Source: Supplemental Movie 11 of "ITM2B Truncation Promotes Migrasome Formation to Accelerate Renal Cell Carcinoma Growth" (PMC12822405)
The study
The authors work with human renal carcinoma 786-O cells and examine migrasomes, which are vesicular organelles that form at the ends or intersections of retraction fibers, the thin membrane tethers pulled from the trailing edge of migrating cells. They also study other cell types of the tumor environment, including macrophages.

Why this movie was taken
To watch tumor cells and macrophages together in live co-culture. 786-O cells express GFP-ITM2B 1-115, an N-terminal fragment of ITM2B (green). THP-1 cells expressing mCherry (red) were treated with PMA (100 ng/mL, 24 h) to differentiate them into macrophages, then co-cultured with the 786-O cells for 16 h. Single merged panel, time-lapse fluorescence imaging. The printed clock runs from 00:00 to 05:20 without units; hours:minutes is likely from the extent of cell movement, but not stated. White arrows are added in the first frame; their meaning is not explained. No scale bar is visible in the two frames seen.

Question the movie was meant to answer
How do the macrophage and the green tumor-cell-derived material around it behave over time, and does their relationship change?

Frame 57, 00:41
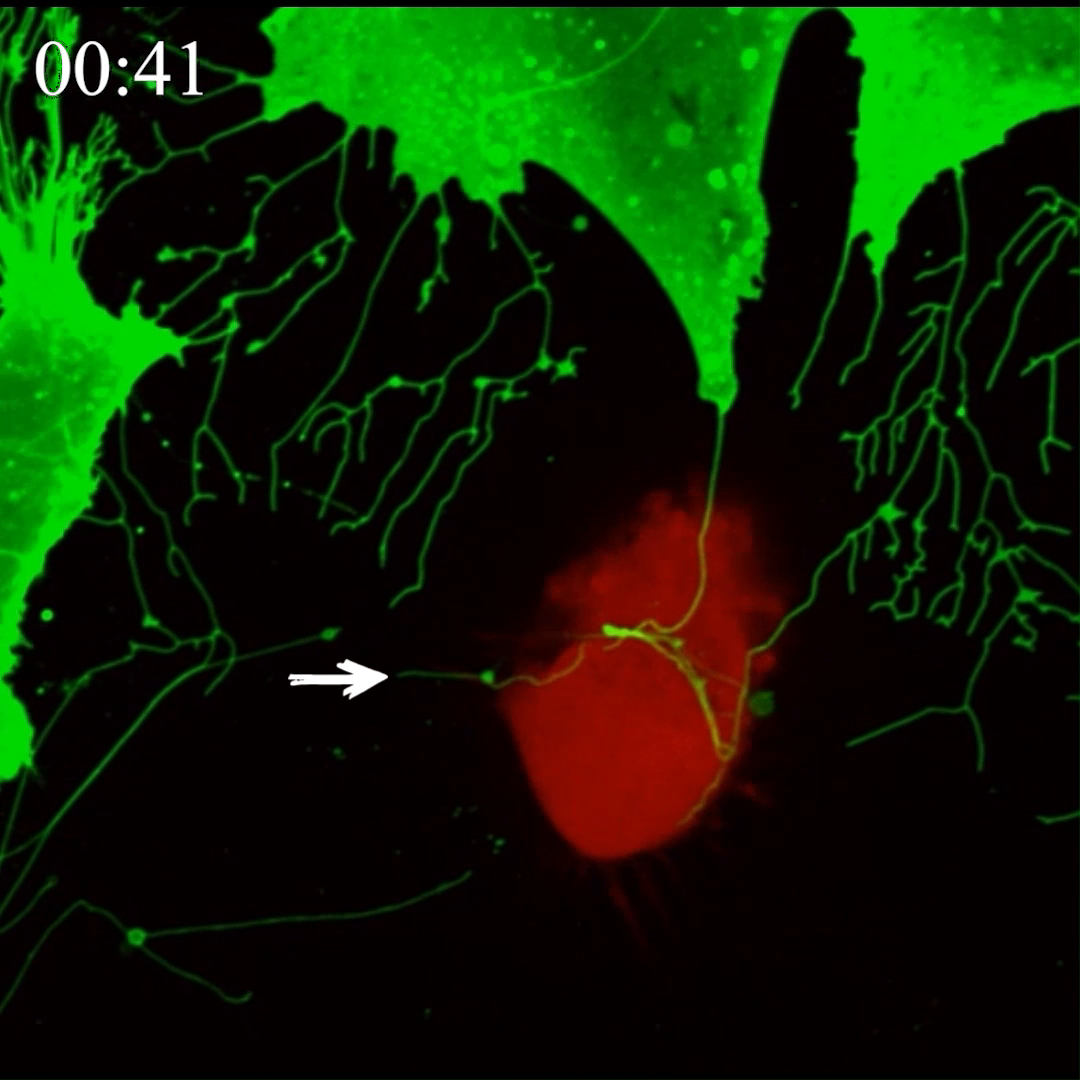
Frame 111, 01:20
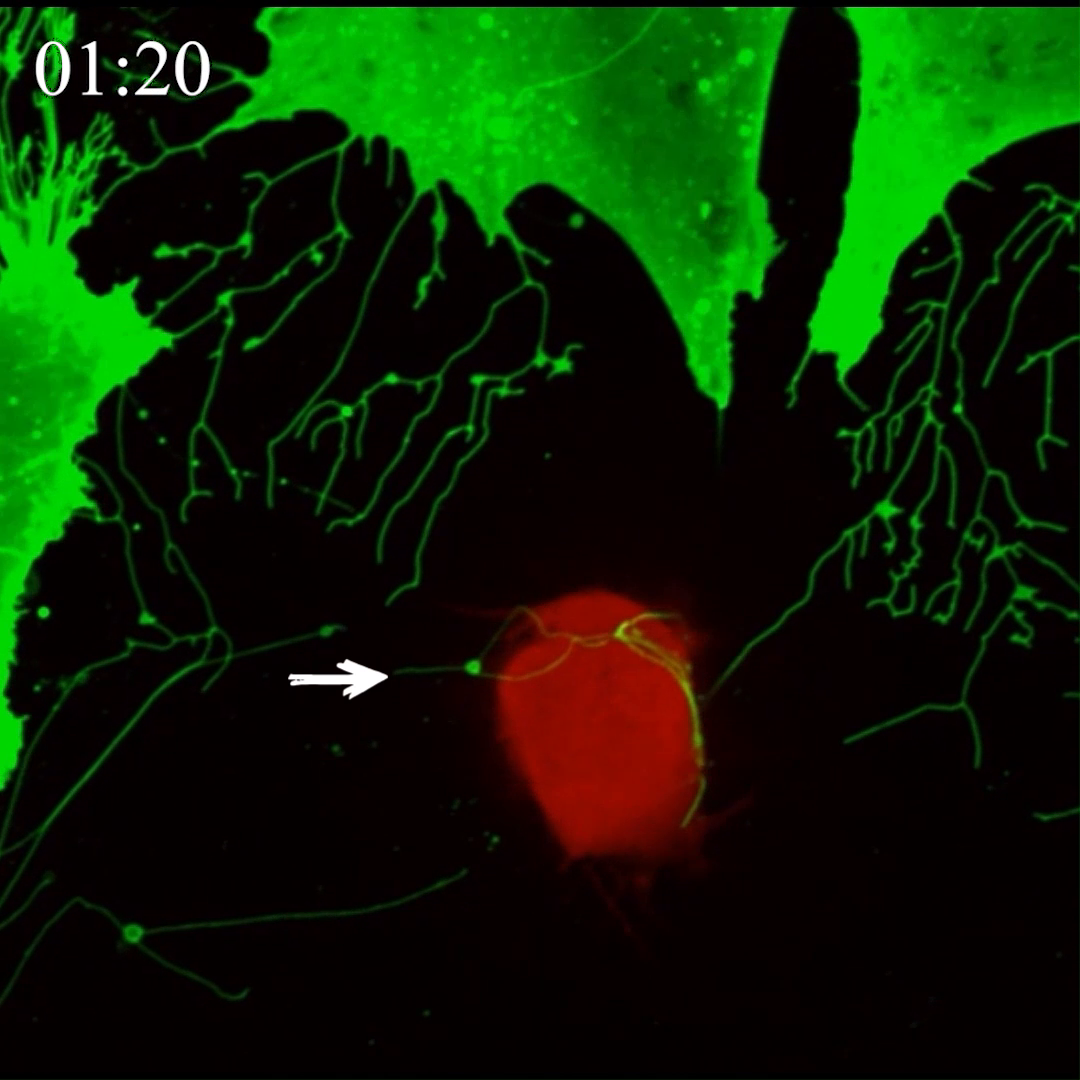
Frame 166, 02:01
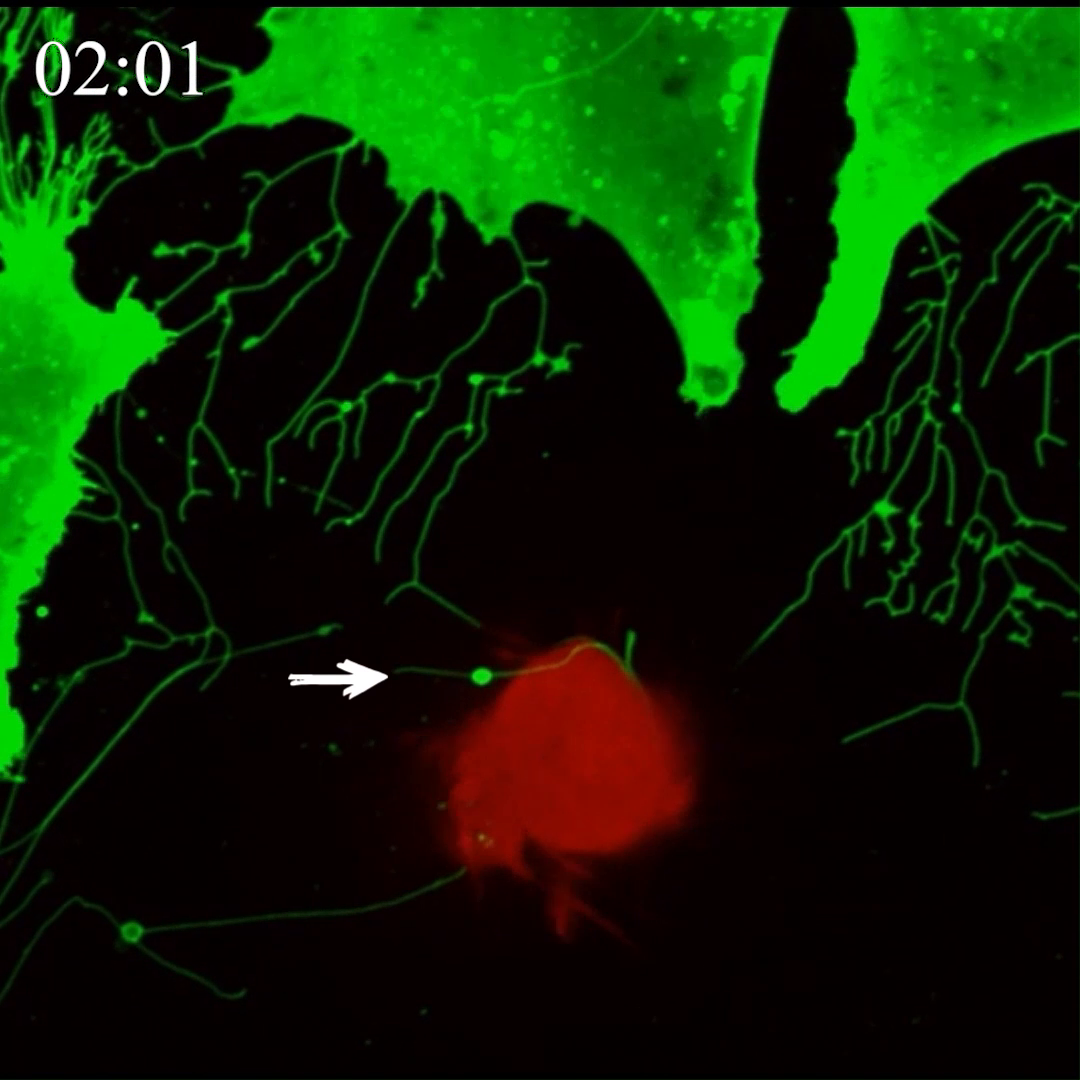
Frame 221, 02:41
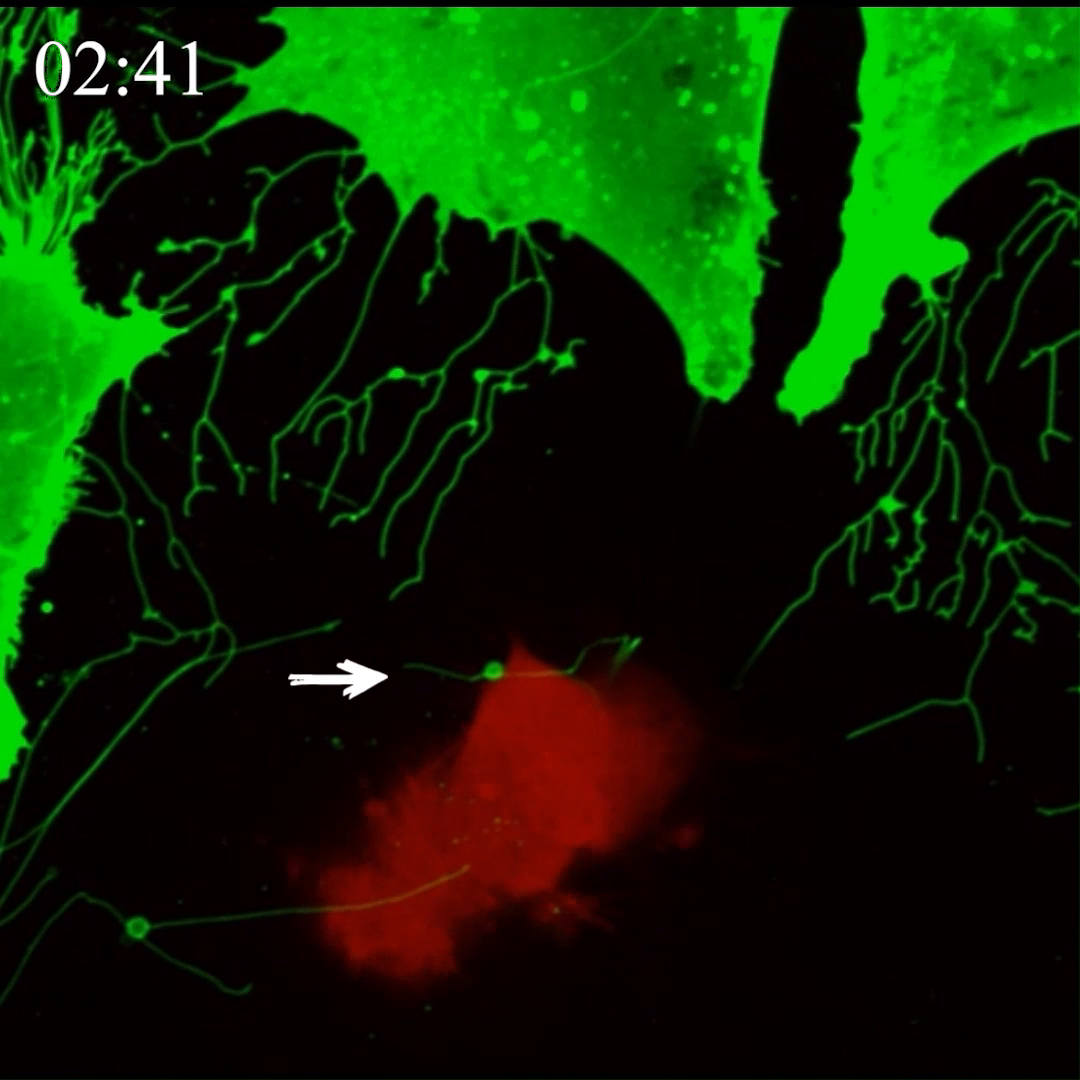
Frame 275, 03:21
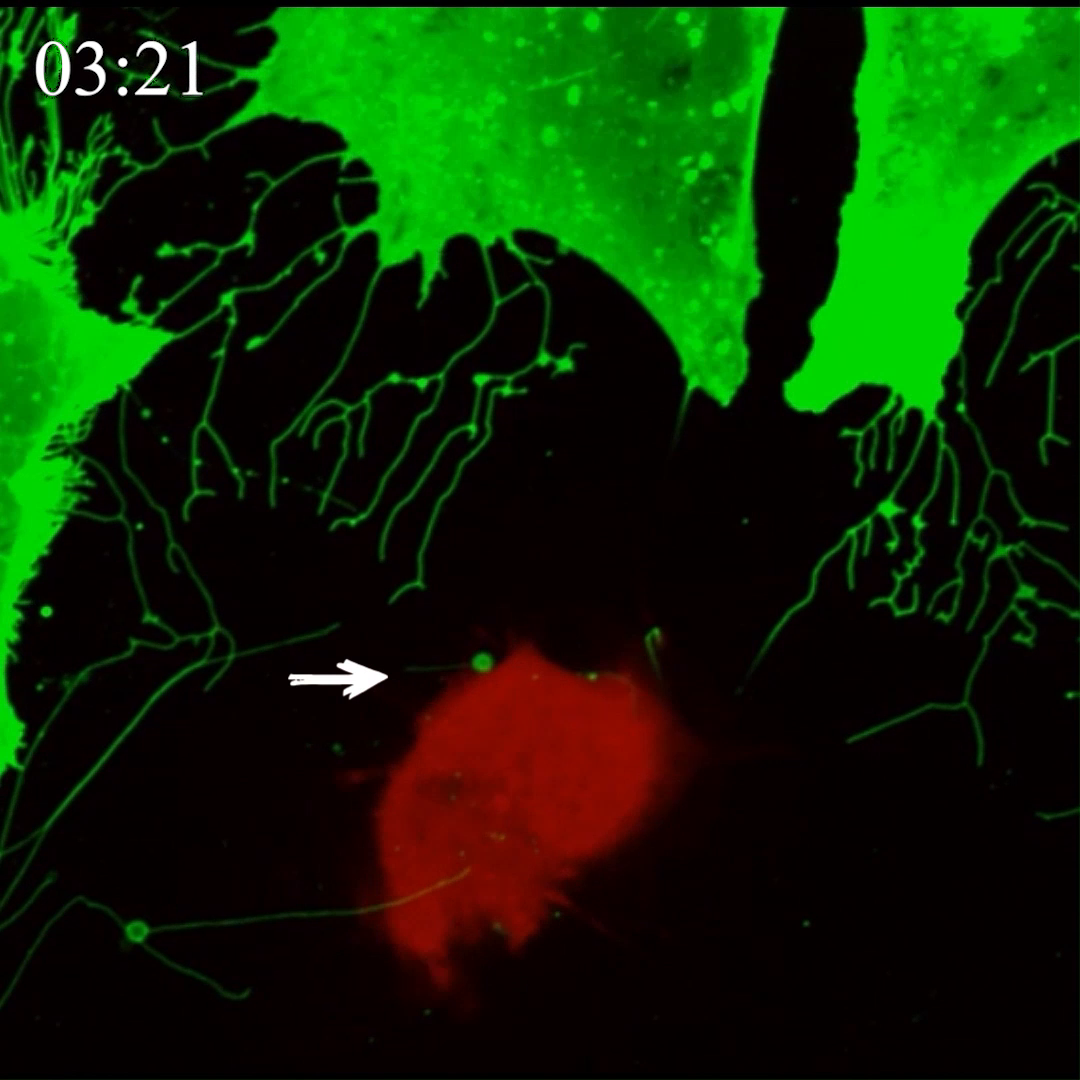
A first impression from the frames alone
A tumor cell re-advances along its own retraction fibers and halts at their former tips. Seen: the lobe advances from about 00:17, following two fibers. By 01:31-01:40 only a short spike is left beyond the front, and it is gone by 01:49. From then to 05:20 the leading corner stays almost exactly where one of the fibers originally ended, apart from a small early overshoot, even though bare substrate lies ahead and the rest of the cell keeps moving. Inference: the fibers may act as a spatial memory that sets both the path and the limit of re-spreading, through retained adhesions or deposited matrix. The background does not mention reuse of fibers by the producing cell.

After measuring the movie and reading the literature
Tumor cell refills ground marked by its fibers
One lobe of one cancer cell grew back over thin fibers lying in front of it, and one corner stayed for over three and a half hours near where one fiber had ended, but the lobe overran the two other fiber endpoints that were measured.

What could not be shown comes first. No fiber was cut, no adhesion or matrix was imaged, and only one lobe of one cell can be followed, so cause is untested. A fiber-shift null did not favor the true alignment. The front held at 1 of 3 measured fiber endpoints, and 1 of 4 halts was at a tip.

What is seen is a tumor cell moving back over retraction fibers that join its edge when filming starts. Such fibers stay stuck where a cell's margin once adhered. After drift correction, the lobe regained about 340 px along fiber F1, roughly 34 µm by the Fig. 6B bar, and came within 15 px of its tip at about 92 min. From then on the front there stayed about 10 ± 7 px beyond the tip for 210 min, and the lobe's left side ran 4-10 px outside the fiber's course.

Two details change the first reading. The short spike after 01:31 is not leftover fiber: spikes swing, reach past the tip and withdraw, as exploratory filopodia do. And the halt belongs to one corner. The second fiber's tip was overrun, and from about frame 211 the adjoining front crossed the third fiber's branch point, then stopped and partly withdrew with fibers still ahead. In the same rows, body area reached 11,206 px on network ground against 672 px on fiber-free ground.

I favor, at about 45%, partial refilling of a former footprint with a local hold at its border. In Movie 4, by eye, one cell's fiber tips lie on its earlier outline, and its front moves onto ground without visible fibers. Thus a tip can mark an old cell border. Against this, a second cell in the main movie stops short of fiber tips, and its flank advances up to 108 px from any fiber. Avoidance of the neighboring cell's tail is a serious rival: the gap closed to about 32 px and then held. Coincidence is about as likely.

None of 5 other movies repeats it; 4 cannot test it.

The paper uses the movie only for macrophage uptake; Fig. 6B shows the lobe without comment. Supplement text was searched, but its pages were not viewed. Footprint memory, with reversal and slight overshoot at the border, is published (PMC8257581), and retraction fibers are already described as spatial memory (PMC10920918). What is left as new is one direct view of one corner holding at one visible fiber tip. Fiber ablation ahead of a re-advancing lobe, away from neighbors, would decide it.

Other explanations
(1) Contact avoidance with the neighboring tumor cell's tail (about 25%). FOR: body gap narrows from 87 to about 32 px, then stays at 32-52 px; the corner and the neighbor's tail tip are level (near y400-410); a filopodium bridges the two at frame 262. AGAINST: the neighbor does not block the downward direction, into which filopodia went.
(2) Ordinary protrusion, with the F1 match a coincidence (about 25%). FOR: only 1 of 3 endpoints held, 3 of 4 halts elsewhere, null not supportive, n=1. AGAINST: a 210 min hold within a few px while the adjoining front advanced over 100 px.
(3) Substrate beyond is poorly adhesive or altered near the macrophage (about 5%). FOR: dark, fiber-free zone there. AGAINST: Methods state a uniform fibronectin coat; the macrophage is about 200 px away. Coating was not imaged.
(4) Drift, splice or threshold artefact: excluded as main cause.
Fibers as rails, separate from an invisible footprint, cannot be told apart here.

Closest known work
PMC8257581 (opened, passages; Nat Commun 2021), the nearest: MDCK, Caco2 and RPE1 cells leave long-lived footprints, MDCK with deposited fibronectin and laminin; cells run within visited ground, reverse at its edge and overshoot it slightly. Same: return within marked ground, hesitation at a border, small overshoot. Differs: whole-cell trajectories in many cells with conditioned-substrate tests; here one lobe on visible fibers, no test.
PMC10920918 (opened, passages; Nat Commun 2024): retraction fibers are integrin-anchored and break off as 'footprints' providing 'spatial memory to migrating cells' (citing earlier work); αVβ5 scaffolds can turn back into focal adhesions. Same: the proposed mechanism. Differs: no re-spreading lobe stopped at a fiber tip in the passages read.
PMC6122981, PMC10397319 and PMC5674152: listed only, not opened. Mitotic re-spreading along retraction fibers is established knowledge, not looked up.
Left as new: only a single direct view of one lobe corner holding at one visible fiber tip.

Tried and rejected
Phase correlation on the right-hand region failed because the cell enters it; replaced by fixed fiber regions. Fiber-shift null: minima at -20 and -60 px, true position not favored; overhang and two parallel fibers may explain this, but it counts against. Gained-area distance to fibers (median 10 px for this lobe, 13 px for the second cell) had no density control; the second cell's flank moved onto ground up to 108 px from fibers. Re-covered area in Movie 4 is contaminated by fibers in the mask, not used; for the same reason its new-ground area (192,353 px) is only an upper guide. 'Remaining spike of old fiber' rejected. 'Lobe halts at the tips' rejected for 2 of 3 endpoints.

